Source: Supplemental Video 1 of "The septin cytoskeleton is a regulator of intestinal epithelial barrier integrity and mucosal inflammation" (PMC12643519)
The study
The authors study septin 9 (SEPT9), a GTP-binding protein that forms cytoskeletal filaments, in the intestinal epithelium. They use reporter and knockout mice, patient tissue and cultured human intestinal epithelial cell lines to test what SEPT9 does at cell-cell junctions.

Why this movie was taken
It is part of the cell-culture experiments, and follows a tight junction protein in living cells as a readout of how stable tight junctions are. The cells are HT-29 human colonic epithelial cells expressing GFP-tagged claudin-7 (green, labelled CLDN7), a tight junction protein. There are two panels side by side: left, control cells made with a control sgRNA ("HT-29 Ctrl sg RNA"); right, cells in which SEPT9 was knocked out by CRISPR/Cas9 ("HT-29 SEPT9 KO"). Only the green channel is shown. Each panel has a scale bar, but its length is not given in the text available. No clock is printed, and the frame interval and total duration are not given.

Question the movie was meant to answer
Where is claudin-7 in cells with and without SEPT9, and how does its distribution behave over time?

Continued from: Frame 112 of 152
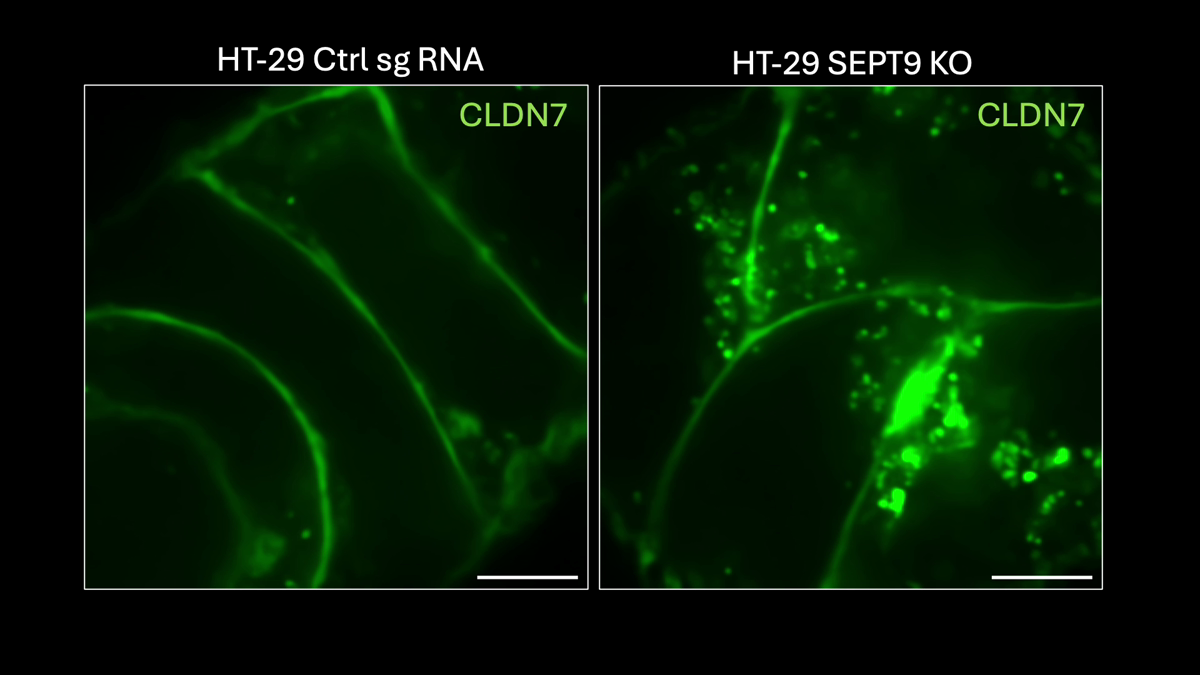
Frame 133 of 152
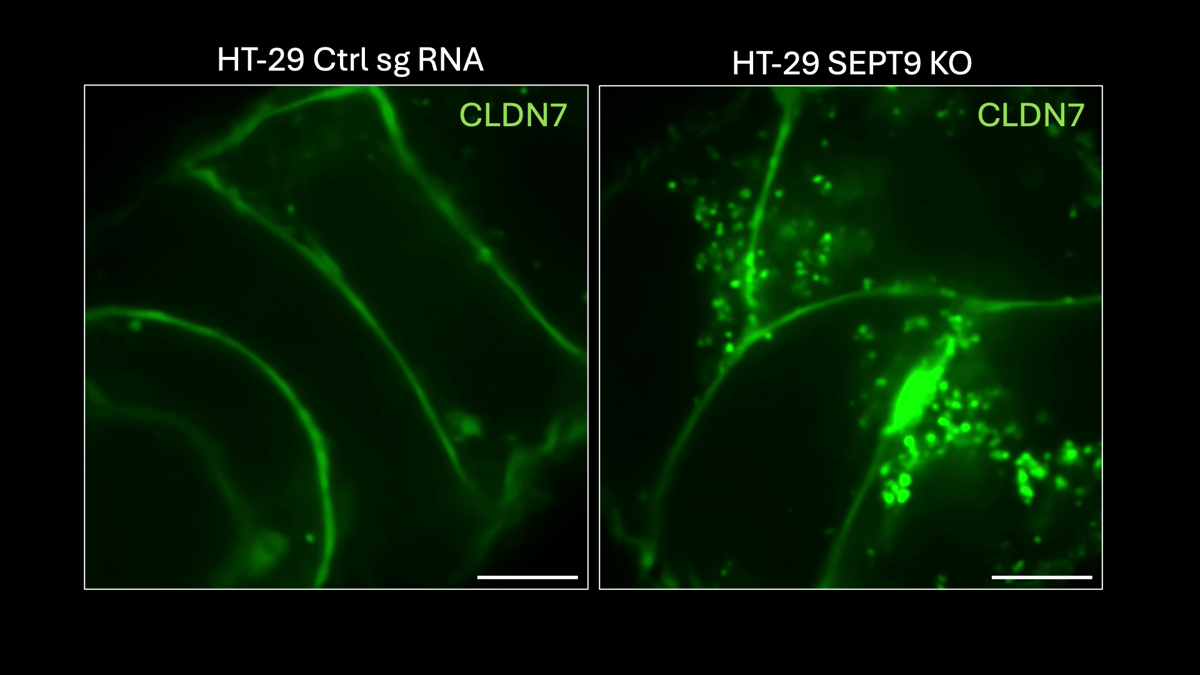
The SEPT9-knockout cells disperse a crowded claudin-7 compartment without emptying the internal pool. Over several acquired steps, the angular cluster on the dense mass's flank breaks into many small, separate vesicles. These spread deeper into that cell until they nearly bridge to the neighbouring cluster, whose ring opens and regroups, so the "persistent" ring I described was temporary too. Some vesicles probably came from the hazy skirt, which may have been vesicles out of focus; fission could add others. The outward spread would fit short motor runs along microtubules, and it weakens the idea of strict confinement to separate sites.

Below the mass, a bright clump resolves into a grape-like group of round bodies, again favouring docking over stable fusion. The mass does not shrink as these vesicles spread; it is slightly larger, so it is not clearly their source, and the borders show no matching gain or loss.

In the control cells, a punctum becomes visible beside the curved border, small membrane loops briefly return at the outer corner, and the thickened stretch of one border persists. Most junctional claudin-7 is still continuous, but the innermost border remains faint.

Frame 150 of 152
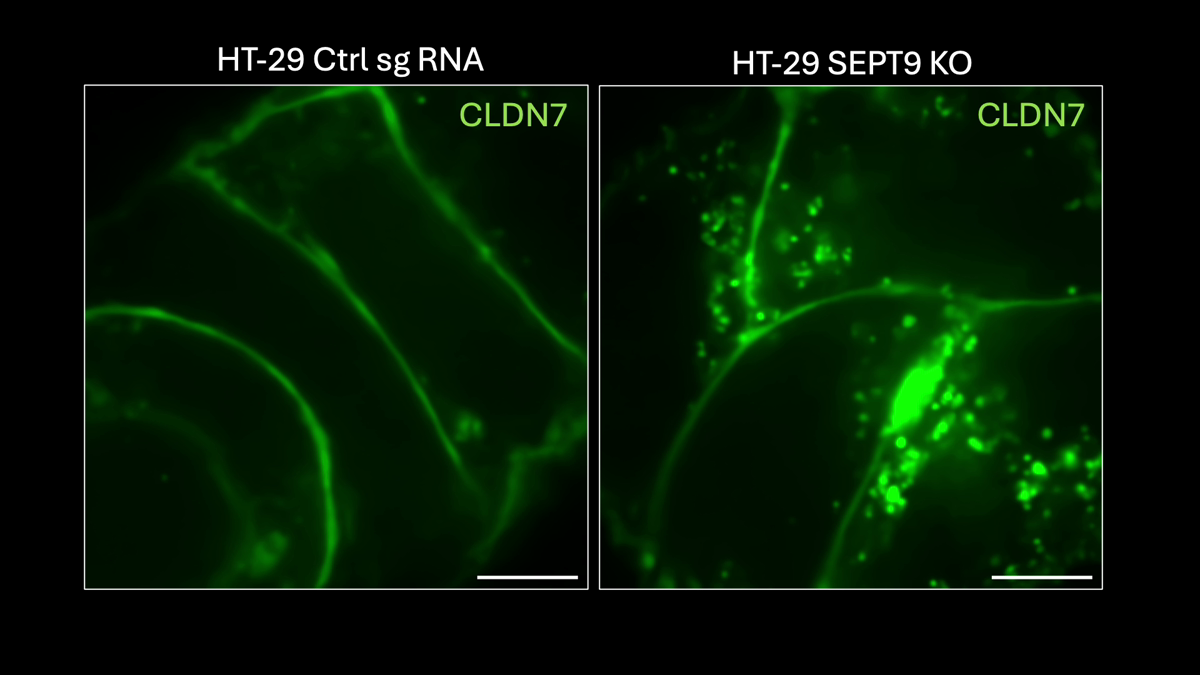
The SEPT9-knockout cells end the movie with their internal claudin-7 pool still large and mobile. The vesicles that had nearly bridged the dense mass and the neighbouring cluster stay crowded at first, then thin out abruptly, leaving scattered and partly elongated bodies on the mass's flank. The bridge was therefore transient, through dispersal, clustering or departure from the focal plane. Below the mass, the grape-like group loosens into a column along the contact, as might occur if vesicles move on microtubules or cortical actin there. A round vesicle at the mass's lower tip stays beside it throughout, probably docked or tethered.

The mass has become broader and smoother, its bright core now nearly half as large again as at frame 1, while the border lines show no matching loss. SEPT9 loss thus accompanies abnormal vesicular storage of claudin-7 without visible collapse of junctional lines; faster uptake, poor recycling or degradation, stalled delivery and higher expression remain unresolved.

The control cells keep the thickened stretch of border, but their claudin-7 lines are no longer all continuous. The innermost border has dimmed to about half its starting brightness, and the end of another fades before it reaches the outer corner. The curved border beside them is as bright as ever, so bleaching is unlikely; tilt, a focal change or true local loss could each explain it.

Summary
Epithelial cells keep claudin-7 at contacts by balancing delivery, anchoring, endocytosis, and recycling or degradation. Times are frame numbers, as no interval is given; the 152 frames hold only 36 acquired images. At frame 1, control cells hold claudin-7 mainly along borders, while SEPT9-knockout cells line their borders but also carry roughly ten times as many puncta and a dense mass on one contact. Through frames 18, 35 and 52, the knockout vesicles repeatedly cluster and separate beside the contacts, some with bright rims, and a few carriers look tubular (frames 34 and 35). At most about three in ten puncta are found in the same place in the next image. A few do stay: one beside the upper contact holds its place all movie. Between frames 112 and 133, one cluster disperses and nearly bridges to another; by frame 150 this has thinned. The pool is never cleared. The mass enlarges through much of the movie, its bright core ending nearly half as large again. Control cells also remodel: a corner loop grows, rounds up and fades; one border thickens locally and stays so; and the innermost border dims to about half.

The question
The movie answers this partly. Location is clear in these few cells: with SEPT9, claudin-7 is mostly at borders with sparse puncta; without it, claudin-7 is at borders and in abundant vesicles (frames 1, 52, 150). Behaviour over time is also visible: the knockout vesicles are mobile and regroup locally, while most border lines persist in both conditions. The knockout borders do not dim overall as the pool moves. Junctional stability is not settled. One vesicle moves off the curved border toward the foot of the upper contact (frames 26 to 52), but whether it formed there is unseen, and no vesicle is clearly seen joining a border; a steady line can also hide rapid exchange. Poor recycling is plausible: in kidney (MDCK) cells, blocking it makes claudin-1 and claudin-2 accumulate inside while ZO-1 stays put [PMC3291620]. Faster uptake, poor degradation, stalled delivery and higher expression remain possible.

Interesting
1. The knockout vesicles favour certain contacts: many flank the upper contact and the mass, but few line much of the curved border. Carriers may gather near a centrosome or a local trafficking site. The pattern is clear, the cause a guess; imaging microtubules, pericentrin, Rab5, Rab11 and LAMP1, with SEPT9 rescue, would test it.

2. The dense mass outlasts nearby vesicle turnover and grows while the upper contact keeps its width, so general blur is an unlikely cause. It could be folded or tilted lateral membrane, a lumen-like pocket or packed vesicles. Its display is saturated, so the gain in protein is unknown. Some vesicles beside it might hold membrane from both neighbours, as claudins, including claudin-7, do in other epithelia [PMC5557494]. Unsaturated z-stacks, electron microscopy, photobleaching and two-colour co-culture would help.

3. One control border broadens, shows two lines by frame 71, then closes into a thickened stretch nearly twice its starting width that lasts to the end. Claudin-7 may line a tilted contact or two partly separated membranes. My confidence in the change is high, in its cause low; a membrane dye, ZO-1 and E-cadherin in three-dimensional time-lapse would distinguish them.

